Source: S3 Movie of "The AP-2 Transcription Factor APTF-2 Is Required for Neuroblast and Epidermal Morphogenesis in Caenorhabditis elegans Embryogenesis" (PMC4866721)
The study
The authors examine what APTF-2 does in embryonic development, using a strain, aptf-2(qm27), with a single amino acid change (glutamic acid to lysine) in the DNA-binding region of the protein. They follow live embryos by time-lapse microscopy and compare them with wild type.

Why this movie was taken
To follow the ventral epidermis with a cell-junction marker, alongside transmitted-light (DIC) recordings. Left panel: wild type; right panel: aptf-2(qm27). Both embryos express HMP-1::GFP (alpha-catenin), which marks cell-cell junctions; the display appears inverted, so dark means more GFP signal. Imaging was on a spinning disk confocal at 20°C. The movie starts when ventral epidermal cells begin to move to enclose the embryo. The printed clock runs from 0 to 492 min over 83 frames, so about 6 min per frame. Scale bar 10 µm. The paper's figures place anterior to the left; this is not stated separately for the movie.

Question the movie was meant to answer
How do the ventral epidermis and the shape of the embryo change over time from this stage, and do the two genotypes differ?

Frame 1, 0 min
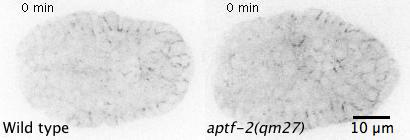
The ventral epidermis is about to enclose the embryo. In *C. elegans*, epidermal cells arise dorsally, and their ventral rows then migrate over a bed of neuroblasts. From other work, two pairs of anterior leading cells extend actin-rich protrusions and meet at the ventral midline. The more posterior pocket cells then close the remaining gap, probably by a purse-string-like contraction. HMP-1 links the cadherin–catenin complex to actin, so new contacts can seal and later carry the actomyosin tension that squeezes the embryo into a worm. APTF-2 is a transcription factor, and the qm27 change probably weakens its DNA binding. The comparison asks whether the epidermis, or perhaps the neuroblasts beneath it, can still support enclosure and shape change.

Both embryos are still open ventrally. Short HMP-1-rich junctions line the flanks and the presumed posterior end, where epidermal cells already contact one another, while the central surface has no continuous epidermal junction network. Small HMP-1 clusters near the posterior midline could be contacts among underlying cells or at an epidermal edge. The mutant has another cluster farther forward and a more tapered posterior, but one frame cannot separate a defect from differences in stage or orientation. Neither embryo has elongated.

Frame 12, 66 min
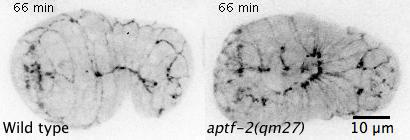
The wild-type epidermis seals the ventral side and enters early elongation, while the mutant epidermis advances but fails to close over the same period. In wild type, the flanks converge around a posterior pocket by 12 min. Opposing edges meet ahead of it by 24 min, and the pocket narrows to a midline seam by 36 min. HMP-1 puncta then resolve into a more continuous junction, as expected when nascent contacts mature, and the body bends and indents behind the head.

In aptf-2(qm27), the edges are still far apart at 24 min. Posterior cells later converge on a thick HMP-1-rich arc, their junctions fanning from it, which suggests tension along a free edge. Farther forward, one flank reaches near the midline but the other lags, leaving a gap at 66 min. So migration and junction assembly are not abolished; left–right coordination or anterior sealing probably fails, through faulty epidermis or neuroblast substrate. Delay alone fits poorly, because the posterior gathers without the anterior seal seen in wild type.

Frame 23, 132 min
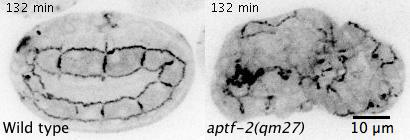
The wild-type epidermis now squeezes the sealed embryo into a folded worm, while the mutant never forms an intact sheet. The wild-type body rolls gradually from a ventral to a lateral view between 66 and 84 min, bringing a row of probable seam cells into sight. They start compact and by 132 min stretch along both arms of the fold, outlined continuously by HMP-1 that thickens on the junctions between neighbours. The view flips abruptly at 108 and 114 min, and parallel copies of the dorsal and posterior borders at 120 min fit an embryo moving while its slices were collected. Together these suggest the first muscle twitches, which in other work begin near 1.7-fold (PMC13072950).

In aptf-2(qm27), the posterior arc gathers into a rosette by 96 min, then disperses into fragments instead of resolving into a seam. The junctions that fanned out behind it fade between 102 and 126 min, leaving a swelling, nearly junction-free posterior surface, so the sheet there is probably retracting. The anterior gap persists, HMP-1 clumps in the head, and the body bulges around a constriction without elongating. Contractility probably remains, but without a ventral seal it deforms the embryo locally. The head clump could be coalesced epidermal edges or pharyngeal junctions. Closure is failing, not merely late.

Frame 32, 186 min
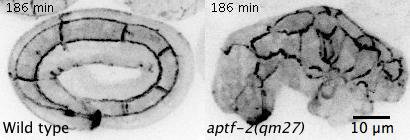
The wild-type epidermis keeps converting circumferential squeeze into length, while the mutant's unsealed epidermis lets the body fold and leaves tissue bulging out ventrally. In wild type, the seam cells become long bands with smooth, continuous HMP-1 borders, and the narrower body curves around the eggshell from 156 to 186 min. The comb-like repeats of single junctions at 138 and 150 min fit an embryo moving while its optical slices were collected, which supports muscle twitching and shows that the junctions withstand it.

In aptf-2(qm27), little changes until about 162 min. By 186 min the ventral notch deepens, the anterior lobe bends down and the body seems to turn from a ventral toward a lateral view: the head clump moves from the middle of the head to its ventral profile while rows of cells with thick HMP-1 borders, probably seam cells and their neighbours, come into view from the opposite side. Some of their apparent crowding is therefore rotation, although contraction could add to it. The posterior ventral lobes carry few junctions, so they are probably internal cells uncovered by epidermis. Retained contractility without a closed ventral belt would squeeze such cells out. The wild-type head shows a similar dense focus with a rod and knob, which favours mouth and pharyngeal junctions for the mutant clump.

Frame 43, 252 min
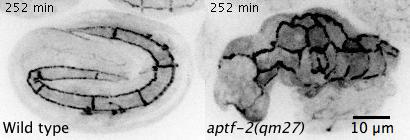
The wild-type embryo enters late elongation as a vigorously moving worm, while the mutant's epidermis contracts in place. In wild type, the body changes posture in nearly every view. By 252 min it doubles back on itself, with narrower seam cells running through the turn. Parallel copies of single junctions at 210–216 min again fit movement during slice collection. In other work, embryos with inactive muscles stop near twofold, and muscle contraction strains the epidermis and strengthens its attachments (PMC13072950). The long seam borders stay almost continuous through this bending, so adhesion keeps pace with their lengthening.

In aptf-2(qm27), the embryo keeps nearly the same posture, with no sign of whole-body twitching. Cells with thick HMP-1 borders, probably seam cells, shorten and draw together into a compact hump. The smooth, junction-free bulges around the hump and anterior are perhaps dorsal epidermis, which in normal embryos fuses into a syncytium. The ventral lobes lose definition and become a loose mass with few junctions. Epidermal tension probably persists, but displaces uncovered tissue instead of lengthening the body. Whether the muscles are absent, inactive or merely ineffective cannot be told here.

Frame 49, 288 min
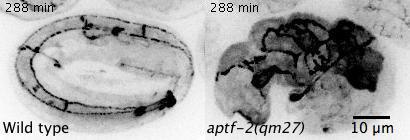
The wild-type embryo continues late elongation, its muscles coiling the body while its junctions bend and recover. Some seam borders pleat on the inside of bends at 258 and 282 min, but others nearby stay smooth, consistent with local buckling, though movement during slice collection could contribute. By 288 min the narrow seam belt follows most of the eggshell. The head repeatedly comes into view with a dense HMP-1 focus at the nose, linked by fine longitudinal lines to a second focus, strengthening the mouth–pharynx interpretation.

The aptf-2(qm27) embryo changes little until about 264 min, then its posterior epidermis collapses. A rounded bulge emerges beneath the posterior by 270 min and enlarges, while the tail end draws in and HMP-1 signal fills cells instead of mainly outlining them. A strand with a dense knob extends ventrally, probably epidermis pulled under tension. Tissue piling up, or rounding, perhaps dying cells losing junctional HMP-1, could explain the darkening. The tangled dorsal borders at 288 min suggest the sheet is failing mechanically.

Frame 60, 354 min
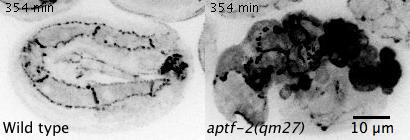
The wild-type embryo keeps coiling and turning inside the eggshell, its head reappearing at different places, yet its seam junctions hold. The long seam borders break progressively into spaced HMP-1 beads, while the short junctions between seam neighbours stay thick and mostly continuous. In other work, only the long borders lengthen after twofold (PMC5821396), so stretch along the body axis may spread HMP-1 into separate anchorage sites, though movement blurs some views. Few borders cross the flanking epidermis, consistent with known fusion into a syncytium. A cross-shaped HMP-1 rosette with fine lines and rungs at 306 and 330 min may be an epithelial tube or the ventral surface, where unfused P cells remain until hatching (PMC7181193).

In aptf-2(qm27), the posterior epidermis breaks into rounded masses. A small piece is already separate at the tail by 294 min and a large lobe bulges clear of the trunk by 300 min; further lobes gather around it, and all become almost uniformly HMP-1-filled. They pull away from the trunk but remain joined by a paler bridge. The ventral strand shortens into a clump by 312 min, as if it lost its anchorage and recoiled. Dorsal borders later fragment into dots without elongation. Rounding favours dying cells over simple piling up, although HMP-1 alone cannot prove death. The anterior lobe barely changes.

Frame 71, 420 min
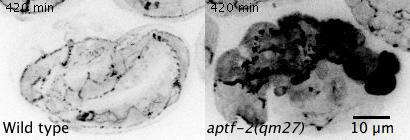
The wild-type embryo keeps coiling as a long worm, and its epidermal junctions survive repeated bending. The beaded seam borders and thick junctions between seam neighbours return in successive poses, so HMP-1 spacing looks like a stable feature of the stretched epidermis. Doubled junctions at 378 min again fit movement during slice collection. A small HMP-1 ring at 396 min probably encircles the opening of an epithelial tube, such as the mouth or rectum. By 420 min some borders look fine and wavy, which could reflect compression on a bend or a different view.

In aptf-2(qm27), the trunk epidermis has largely stopped changing. It stays short and lobed, its borders already merged into a dark mass with scattered dots, and it darkens only slightly, so there is little sign of further contraction. The display is saturated in its darkest parts, which could hide finer changes. The mid-ventral clump is drawn up against the trunk by about 420 min. The posterior lobes swing ventrally and press together but stay joined to the body by their bridge. Uncovered ventral tissue barely changes. An epidermis this static is probably failing or dying rather than still pulling, and autofluorescence from dying cells might add to the dark signal.

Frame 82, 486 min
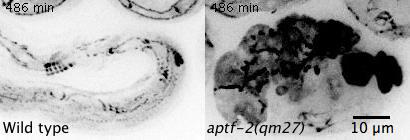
The wild-type embryo finishes elongation and almost certainly hatches, ending as a larva no longer confined by the eggshell. It stays coiled in the oval space through 480 min, but by 486 min both arms of a broad bend run beyond the former boundary and out of view. Intact seam borders and thick junctions between seam neighbours persist to the end, so the sealed epidermis has withstood hours of muscle-driven bending. Grids of repeated junction dots fit rapid movement during slice collection. A dense HMP-1 rosette joined to fine longitudinal lines at 432, 444 and 462 min is probably part of an epithelial tube, though which one is unclear and ventral epidermal borders could contribute.

In aptf-2(qm27), neither elongation nor hatching occurs. The posterior lobes swing outward and their bridge to the body thins to a narrow contact, so they are probably detaching. The trunk keeps nearly the same dark, clumped and dotted HMP-1 pattern, while the mid-ventral clump breaks into small dots between about 456 and 486 min. Losing adhesion and dying cells would explain this, but HMP-1 cannot confirm death.

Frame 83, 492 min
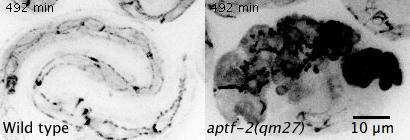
The wild-type animal keeps its long body and intact epidermis as it bends again, recoiling within 6 min from one broad bend into a loose S-shaped fold. Most seam borders appear as beaded, paired lines linked by thick junctions between seam neighbours, with little doubling, so the body was probably quieter during this stack. The coil still crosses the space the eggshell had bounded, on one end and on one side, so the animal is almost certainly a hatched larva that has bent back beside its old position rather than an embryo still confined.

In *aptf-2(qm27)*, the body stays unelongated and its dorsal HMP-1 remains clumped. Only the detaching posterior lobes change, pressing together into one mass with a small bulge, still touching the body. That fits loose, rounded cells rather than a tensioned sheet.

Across the movie, the mutant epidermis can move and gather but does not seal. Failed closure probably leaves its contractility without a continuous belt to lengthen the embryo, but HMP-1 cannot show whether APTF-2 acts in the epidermis or the neuroblasts beneath.

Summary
The ventral epidermis must seal into a continuous sheet before its contractility can squeeze the *C. elegans* embryo into a worm. HMP-1 (alpha-catenin) joins cadherin contacts to actin, so it marks the junctions that carry this tension. Both embryos begin open ventrally (0 min). In wild type, opposing edges meet by 24 min and the posterior pocket narrows to a seam by 36 min. The body folds by 132 min, with probable seam cells elongating behind continuous junctions. Twitching probably starts between 102 and 120 min. The coiling animal keeps its junctions, whose long borders become beaded after about 290 min, and almost certainly hatches between 480 and 486 min.

In *aptf-2(qm27)*, the edges advance, but an anterior gap remains at 66 min and the posterior arc fragments after 96 min. The body constricts and bulges by 132 min, then folds and appears to turn toward a lateral view by 186 min, with probably uncovered tissue bulging ventrally. Posterior epidermis collapses from about 270 min into rounded, HMP-1-filled lobes that barely touch the body by 492 min. The trunk changes little after about 330 min, and no worm shape forms.

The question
The genotypes differ clearly in these two embryos. The wild-type epidermis encloses the embryo (12–36 min) and elongates it (132 and 288 min). The mutant epidermis moves and assembles junctions but leaves a ventral gap (24–66 min), and its body stays short and lobed (132–492 min). Failure over eight hours argues against simple delay.

The movie answers the descriptive question clearly, but the cause only partly. One embryo per genotype cannot give penetrance. Mutants in the paper's S1 and S2 movies fold partly, one lengthens its seam cells and one moves abruptly, so this embryo may be severe. The S2 mutant also rearranges its dorsal epidermis late and irregularly, so defects may not be only ventral. HMP-1 alone cannot show whether APTF-2 acts in epidermis or neuroblasts, nor whether failed closure alone causes the later collapse.

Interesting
1. Mutant posterior cells gather into an HMP-1-rich arc and rosette by 96 min, which then disperses. Contractility may persist while new contacts or their substrate fail. Confidence is moderate. Imaging myosin and actin, cutting the arc with a laser, and rescuing APTF-2 separately in epidermis or neuroblasts would test this.

2. Mutant posterior epidermis darkens and rounds from about 270 min, and its lobes nearly separate by 492 min. The cells may be losing adhesion and dying, or HMP-1 may be leaving junctions; autofluorescence could contribute. The change is clear, its cause uncertain. Death markers, a membrane marker and unlabelled mutants would separate these.

3. Wild-type long seam borders stay nearly continuous to about 280 min, then become increasingly beaded by 378 min, while junctions between seam neighbours stay thick. In other work only the long borders lengthen after twofold (PMC5821396), so axial stretch may space HMP-1 at actin anchorage sites. The pattern is fairly secure, the mechanism a guess. Co-imaging actin and HMP-1 in embryos with paralysed muscle would test whether beading needs muscle-driven strain.

